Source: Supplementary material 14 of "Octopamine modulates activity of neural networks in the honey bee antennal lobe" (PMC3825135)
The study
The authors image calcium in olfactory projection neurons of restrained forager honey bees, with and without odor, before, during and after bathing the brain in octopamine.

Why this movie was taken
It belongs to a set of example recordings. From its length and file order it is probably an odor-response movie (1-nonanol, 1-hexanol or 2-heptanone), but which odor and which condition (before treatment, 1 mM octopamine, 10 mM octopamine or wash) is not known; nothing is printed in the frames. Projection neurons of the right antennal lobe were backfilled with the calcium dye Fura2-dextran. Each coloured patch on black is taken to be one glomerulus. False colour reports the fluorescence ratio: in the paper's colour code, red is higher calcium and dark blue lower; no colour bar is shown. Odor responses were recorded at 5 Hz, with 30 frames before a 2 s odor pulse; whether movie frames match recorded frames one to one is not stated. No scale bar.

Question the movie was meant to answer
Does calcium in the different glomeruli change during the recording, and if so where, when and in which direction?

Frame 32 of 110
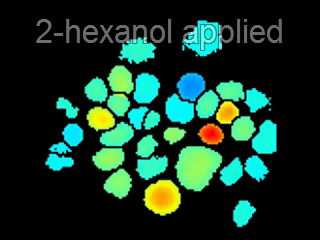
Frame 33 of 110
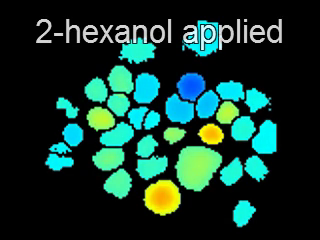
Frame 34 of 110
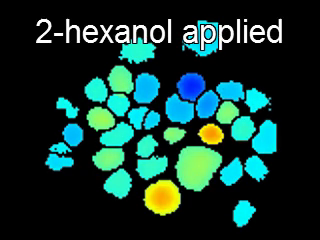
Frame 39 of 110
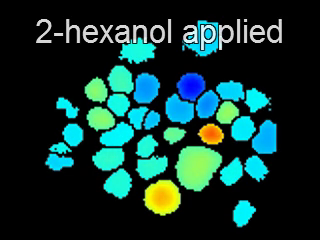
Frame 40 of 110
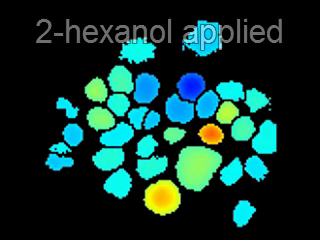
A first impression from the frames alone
Deep odor suppression in a glomerulus that is excited by the same odor in the companion conditions. Seen: it drops in the first odor frame, sinks to the lowest level in the array by about frame 38, and begins to recover when the label disappears. According to my notes, the same glomerulus rises to this odor in the untreated, 10 mM and wash recordings. Established: octopamine receptors sit on inhibitory antennal lobe neurons. Inference: octopamine at 1 mM may tip this glomerulus from net excitation to net inhibition. The return at 10 mM means either a non-monotonic dose effect or trial-to-trial instability.

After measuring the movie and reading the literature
Apparent octopamine sign flip is a mislabelled movie
The dark-blue drop in one bee odor-map unit is real, but the movie captioned "2-hexanol" is the same recording published elsewhere in the set as the 1-nonanol response, and 1-nonanol already inhibits this unit before any octopamine.

In the honey bee antennal lobe each odor excites some glomeruli and inhibits others. The first reader saw one upper-centre glomerulus turn deep blue in a movie captioned "1mM OA, 2-hexanol", knew that it brightened in the matching untreated, 10 mM and wash movies, and suggested that octopamine flips it from excitation to inhibition.

The drop is real: 10 of 10 odor frames are below -2 SD, the mean is -0.188 colour units (13 SD), and it is the lowest of 33 patches. In the three companion files it does rise, by +0.17 to +0.21.

But the whole map differs, not just this glomerulus. The three companion files agree with one another (r = 0.84-0.90), while this one fits them poorly (r = 0.21-0.36). Its map resembles the paper's 1-nonanol example, with A33 and A17 excited and A29 inhibited.

I therefore opened the movie captioned "1mM OA, 1-nonanol" (MOESM6). It is the same recording. Random pre-stimulus fluctuations match in 33 of 33 glomeruli (r > 0.8), and 108 of 108 frames match the same-numbered frame. In the 14 other pairings of the six movies, 0 of 33 glomeruli and 0-8 of 108 frames match. Separate trials do not share noise, so one caption is wrong. The copy is not pixel-exact, as recompression would give.

The wrong caption is almost certainly that of movie 14; this step is inference. Its map matches the untreated 1-nonanol movie at r = 0.94, where the same glomerulus, with no octopamine, is already the most inhibited (-0.165, 4 SD, one trial). In the paper's bars every plotted glomerulus, A29 included, is positive for 1-hexanol at 1 mM octopamine, whereas A29 is negative for 1-nonanol before and during 1 mM. Naming the patch A29 is my inference. The Methods do not list "2-hexanol".

So there is no evidence here for a reversal at 1 mM and a return at 10 mM; one odor was compared with another. Inhibition of A29 by nonanol is in the source paper, and its model lets octopamine act in both directions. Whether 1 mM octopamine deepens the inhibition cannot be judged from separately scaled movies: one plotted animal hints at it, the pooled data do not. What causes the inhibition is untested.

What remains useful is a warning: movie 14 should not be used as a hexanol response. I found no correction notice in the paper text. The 2-heptanone movies and the nonanol 10 mM and wash movies were not opened, so further duplication is untested.

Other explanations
1. Real 1 mM octopamine sign flip to hexanol. For: only the captions. Against: movie 14 is the same data as movie 6; Fig 3c shows A29 and all other plotted glomeruli positive to 1-hexanol at 1 mM; Fig S3a shows responses before and at 1 mM OA strongly correlated (rho 0.8, 621 responses), with at most rare strong reversals. About 1%.
2. The recording is hexanol and movie 6 carries the wrong caption. For: identity alone cannot tell which caption is right. Against: r = 0.94 with nonanol pre, 0.21 with "2-hexanol" pre; the nonanol layout in Fig 1c and ranking in Fig 3d and S1b. About 2%.
3. Trial-to-trial instability under one odor. Against: 3 of 3 other "2-hexanol" trials agree (r = 0.84-0.90). It could not explain identical noise. <1%.
4. Display artefact. Per-movie scaling is real (baseline colour 0.20-0.36), but cannot turn a fall from a movie's own baseline into a rise; masks fixed (IoU 0.97-0.99); caption does not cover the patch. Rejected.
5. Octopamine deepens an existing nonanol inhibition. One plotted animal has A29 more negative at 1 mM than pre (Fig S1b about -0.04 vs -0.024 by eye; also Fig 3d). In the movies -0.188 vs -0.165 on different scales: cannot tell. Pooled negative responses go the other way, if anything: less negative at 1 mM, not significantly (Fig 5a).

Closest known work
Nearest: PMC3825135 (source, opened): the same nonanol inhibition of A29, pre and at 1 mM, and an up-or-down octopamine model (Fig 8b). It differs from the claim in that the odor is nonanol and the inhibition exists before octopamine. Nothing biological is left as new; what is left is the file duplication itself.
PMC11377060 (opened, passages only): fast calcium imaging of bee projection neurons; 37% of traces inhibitory, a common class lasting the odor and ending after offset, as here. No octopamine in the passages read.
PMC3807565 and PMC3022584 (not opened; openings in search results): AmOA1 receptor anatomy.

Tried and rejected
Drift, mask change, caption overlay, colour scaling and trial instability as causes of the fall: rejected. All 15 pairings of the six movies were tested for duplication; only 14 with 6 is a copy. The next highest, "2-hexanol" pre with nonanol pre, has median noise r 0.20, 0 of 33 above 0.8, 7 of 108 frames: not a copy. Colour fit is imperfect (error up to 69 RGB units), so only direction, rank and relative size are used. The blank last frame was dropped. Not tested: whether MOESM10 (probably 2-heptanone 1 mM) is also a copy; nonanol at 10 mM and wash. The late right-side rise (frames 90-109) is in movie 6 too, as the same data, and a similar rise is in the wash movie; not pursued.

